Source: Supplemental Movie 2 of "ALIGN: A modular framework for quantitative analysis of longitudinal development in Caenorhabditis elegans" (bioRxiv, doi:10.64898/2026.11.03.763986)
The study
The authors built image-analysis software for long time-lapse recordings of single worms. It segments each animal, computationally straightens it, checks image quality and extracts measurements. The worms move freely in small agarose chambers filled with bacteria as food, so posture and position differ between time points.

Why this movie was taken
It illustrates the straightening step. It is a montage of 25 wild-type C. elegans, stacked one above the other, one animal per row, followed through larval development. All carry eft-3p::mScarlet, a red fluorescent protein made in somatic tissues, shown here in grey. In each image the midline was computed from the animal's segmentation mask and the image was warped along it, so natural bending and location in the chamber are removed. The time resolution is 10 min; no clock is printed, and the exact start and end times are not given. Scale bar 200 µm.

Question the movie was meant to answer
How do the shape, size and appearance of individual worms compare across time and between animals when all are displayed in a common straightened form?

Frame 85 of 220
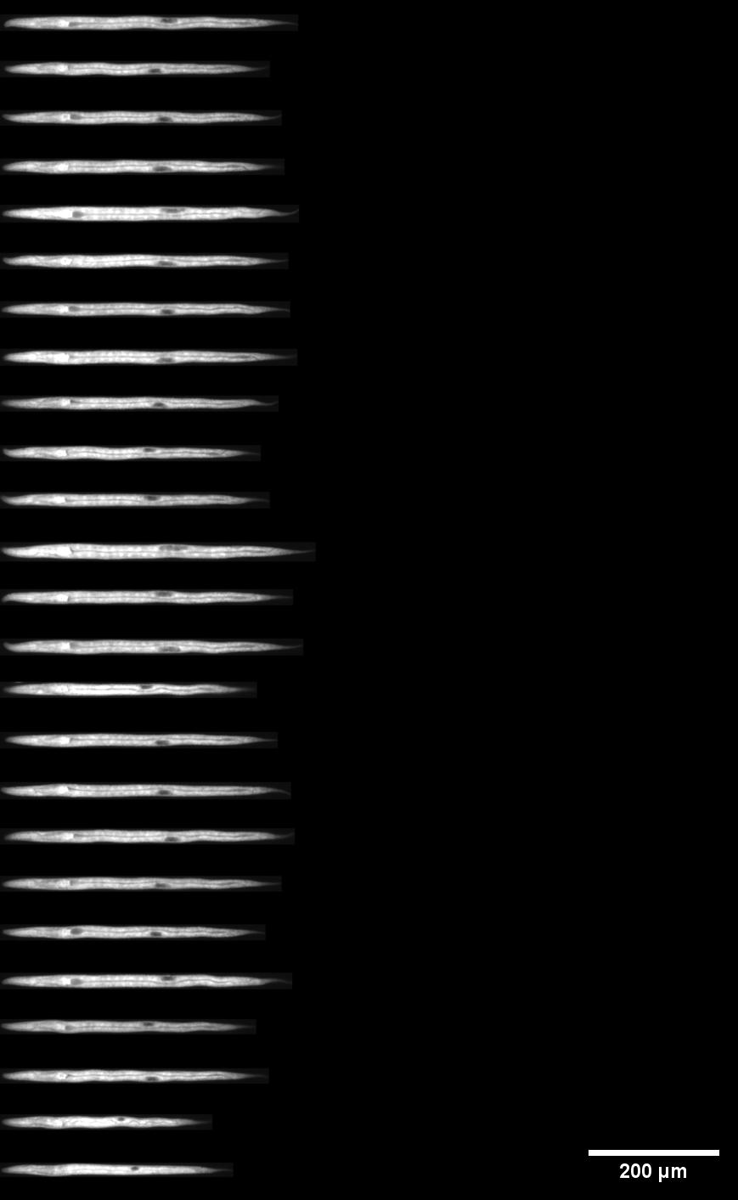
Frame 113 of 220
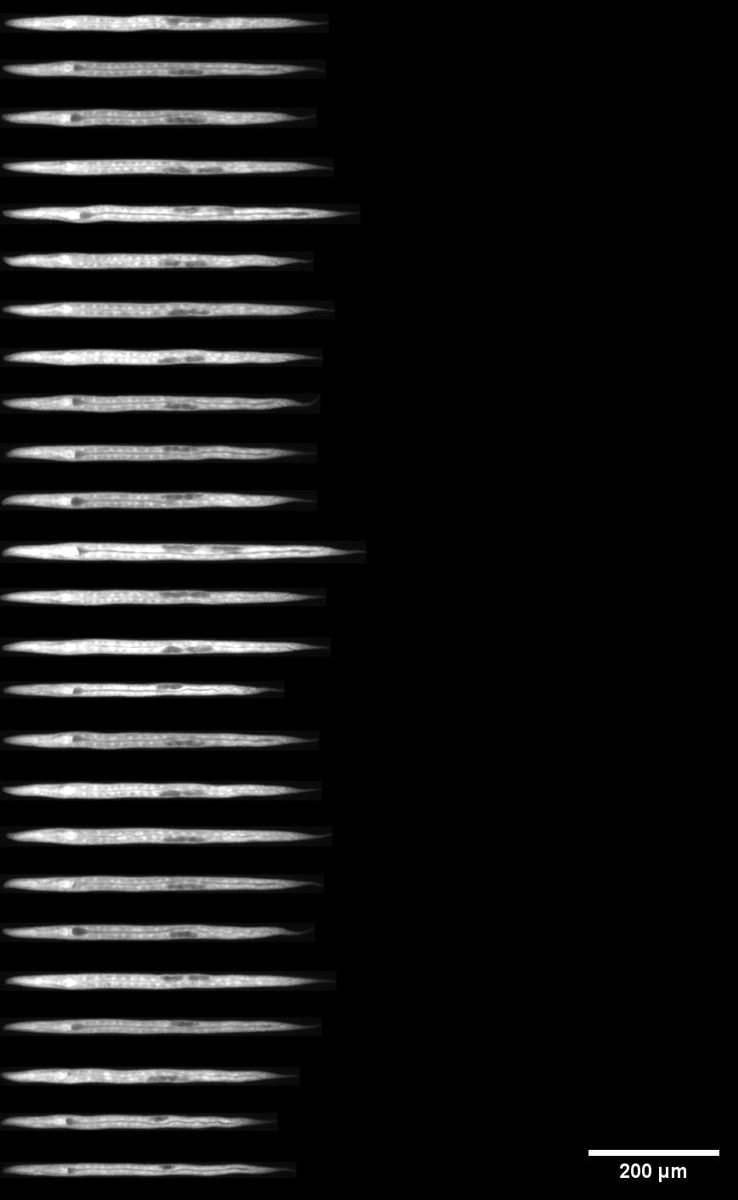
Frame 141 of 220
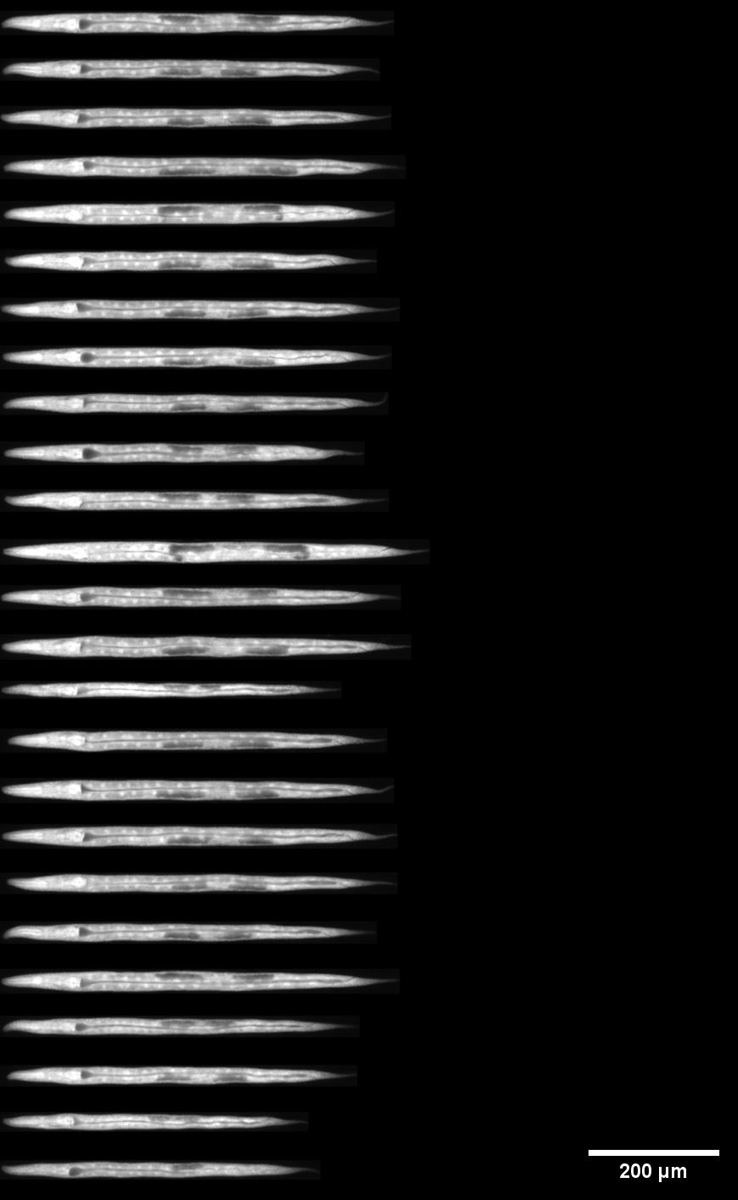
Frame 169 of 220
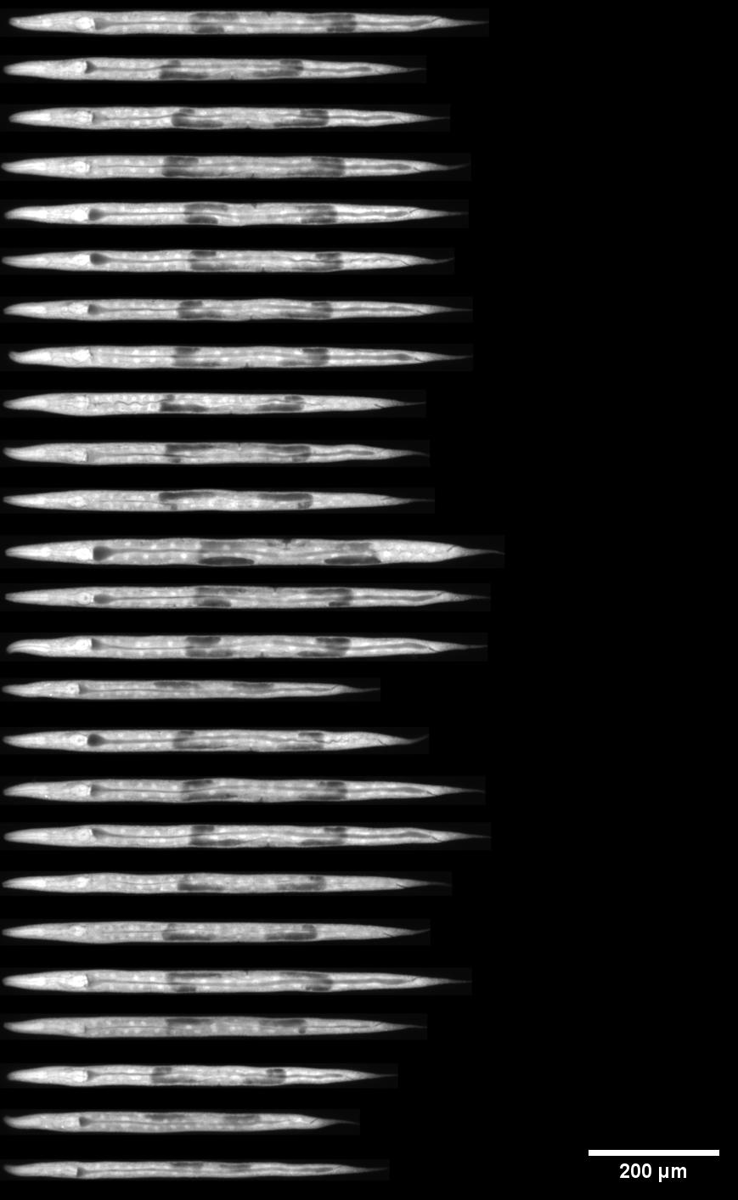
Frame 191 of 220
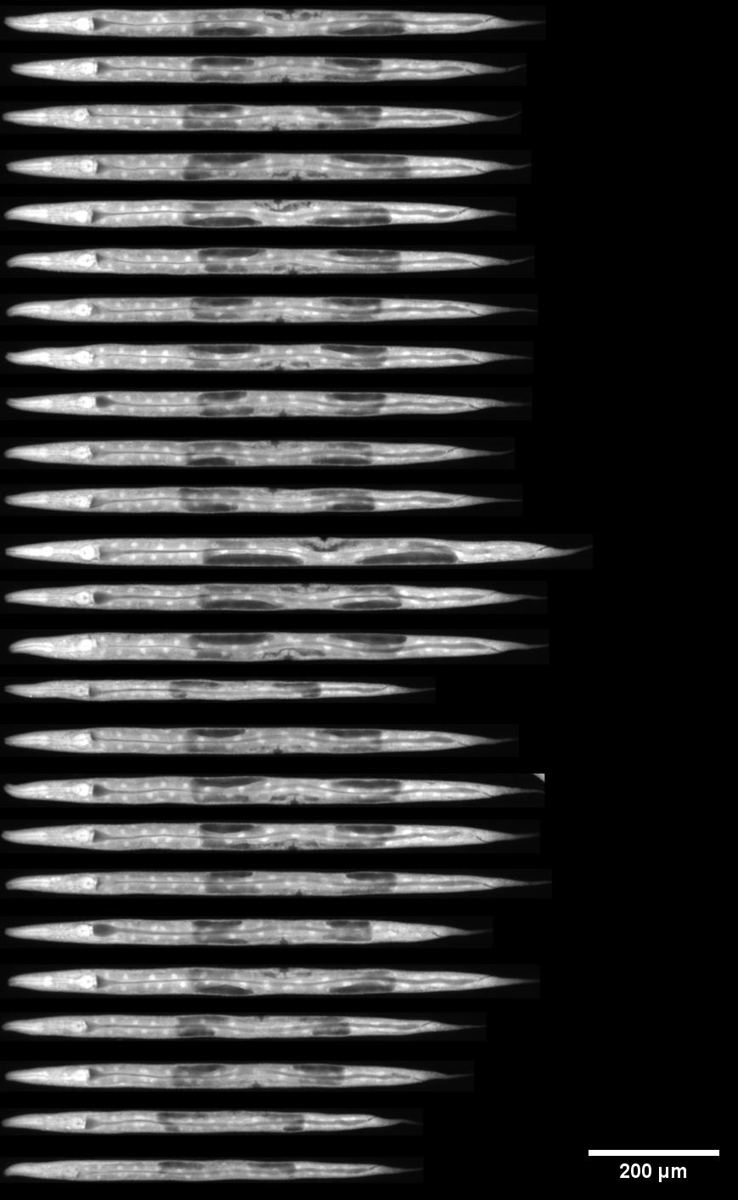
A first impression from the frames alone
Each worm seems to keep the same left or right side toward the objective for about a day, through several molts. Seen: in the sampled close-ups the mScarlet-poor gonad stays on one image side in a given animal (worms 6-9 and 14 on one side, worms 10-13 on the other) from about frame 76-88 to 138. The vulval notch later appears on that same side, with the germline arms opposite. Established: with the head always at the same end, ventral up or down tells which flank faces the camera unless an image is mirrored, and crawling worms lie on one flank. Inference: these freely moving worms rarely change flank, or return to the same one, despite three probable molts. The persistence is not explained by the background. It could reflect chamber confinement, a handed individual posture, or a per-animal display flip followed by true persistence. Flips between sampled frames would be missed.

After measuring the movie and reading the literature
Straightened worms keep one displayed belly side
From the end of the first molt to the end of the movie, 24 of 24 scorable worms are shown with the belly on the same side of the strip for about 24 hours, but it could not be tested whether the worms really stayed on one flank or the strips were turned to match each other.

The test that would settle this, scoring the belly side in raw images or reading the montage code, could not be run. What follows confirms a displayed pattern and leaves its cause open.

A worm on an agar surface lies on one flank, so with the head at the left the position of the gonad, and later the vulva, tells which flank faces the microscope, provided the image has not been mirrored. The first reader noticed in sampled frames that each worm keeps its own side.

The pixels bear this out. Scoring all 220 frames in 24 of 25 worms, 14 have the belly down and 10 up. From frame 76 to 220, about 24 h, 0 of 24 worms show a lasting switch in 3,480 worm-frames; two low-scoring frames were one false alarm and one brief midline position. All 24 gonads later turn to the opposite, dorsal edge as expected. The measurement is not blind: displayed side does change earlier, in worm 2 near frame 57 and worm 17 near frames 52, 56 and 74, the last as its length resumes increasing. Switches fall from at most 15 per 44 worm-hours around frames 26-36 to none after 76, although the earliest counts include misread faint gonads.

Whether the animals stayed put is untested. The paper gives no rule for which way up a strip is shown, although strips are consistently head-left, so some undescribed turning occurred. Independent random mirroring is excluded by the persistence itself; turning each image to match its neighbours is not. Biology makes that suspicion serious: in similar chambers L1 larvae flip 6.4 times an hour in molt-associated sleep and 0.4 times awake, and larvae in 20 um deep chambers sometimes flip around molts. If the waking L1 rate held, about 230 flips were expected.

The alternative is wedging. Switches vanish as the body grows from about 14 to 17 um across, and the chambers are plausibly 20 um deep (inference). Another device uses channel height near worm thickness to stop rotation. Against my reading, worm 17's prolonged reversal, the mixed 14:10 rows, Fig. 1C, where the belly side seems to change between stages, and a pooled texture difference across switches argue against a perfect alignment step. Clean single-worm comparisons could not separate a roll from a mirror image.

I confirm the displayed pattern, cannot tell about the interpretation, and lean only slightly (about 50% against 42%, inferred) to a display step. The source paper does not report it and its other movies cannot test it.

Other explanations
1. True persistence, about 42%: growing larvae are wedged in shallow chambers and stop rolling. For: switches fade as diameter goes from about 14 to 17 um; the range of positions in Supplemental Movie 1 suggests about 630 um wide chambers (inference, assuming both movies share a set-up), matching the 600x600x20 um type; PMC8327290 matches channel height to worm thickness to prevent rotation; worm 17's last switch falls near a molt. Against: high flip rates in agarose microchambers and flips around molts in 20 um chambers; PMC4099128 models planar confinement as turning out-of-plane rotation into a flip. Chamber depth for this movie is not stated and no other depth was available.
2. Even number of flips between samples, under 3%: needs a return to the same side in 24 of 24 worms in every interval.
3. Individual left or right preference, under 3%: the 14:10 split is unremarkable and several worms changed side early.
4. Independent random mirroring of each image: excluded, since it would give about 50% side changes between frames.
5. Scoring artefact: excluded after frame 76, as the same kind of measure finds worm 17's switches.

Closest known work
Nearest: PMC5384828 (opened): scores lying side from the ventral gonad in agarose microchambers; 0.4 flips/h awake, 6.4/h asleep in L1. Same readout and chamber family; opposite outcome, and only mid-L1 to early L2. Left as new: a displayed-side record of 24 worms from L2 to the end of L4 with no lasting switch, if it is not a display effect.
PMC5512614 (opened): gonad or vulva used for left-right orientation of larvae in 20 um polyacrylamide chambers; animals sometimes flip around molts. Implies persistence between molts; differs in that no change is displayed here at the later molts.
PMC4099128 (opened): flips said to occur exclusively in lethargus under standard conditions; no day-long side record.
PMC8327290 (opened): channel height near body thickness keeps orientation; deliberate trapping, not free chambers.
PMC3335040 (abstract only): device geometry used to orient worms laterally.

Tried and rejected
Testing for mirroring by left-right body asymmetry: comparing ventral-up with ventral-down worms found no usable difference (leave-one-out 7-14 of 24, permutation p 0.32-0.96; anterior-posterior arm ratios one p=0.038 in 21 tests, map p 0.08-0.89). No positive control, so this neither shows nor excludes mirroring. Comparing gut texture across switches after re-aligning the ventral side: worm 17 0.80 across vs 0.89 same side (p=0.12), worm 2 0.85 vs 0.87 (p=0.79). A switch looks almost like a plain mirror image; a real 180-degree roll of a translucent worm in widefield would too, so it does not decide. The pooled comparison went the other way (0.70 across vs 0.84 same side, p about 1e-26, n=206 and 2,962), as a physical roll would predict, but it mixes in misread faint frames and non-independent pairs. Scoring lethargus by visibility of the gut lumen failed to isolate molts, so molt times here are approximate and flips inside lethargus were not counted separately. The first asymmetry index was too weak before frame 40.

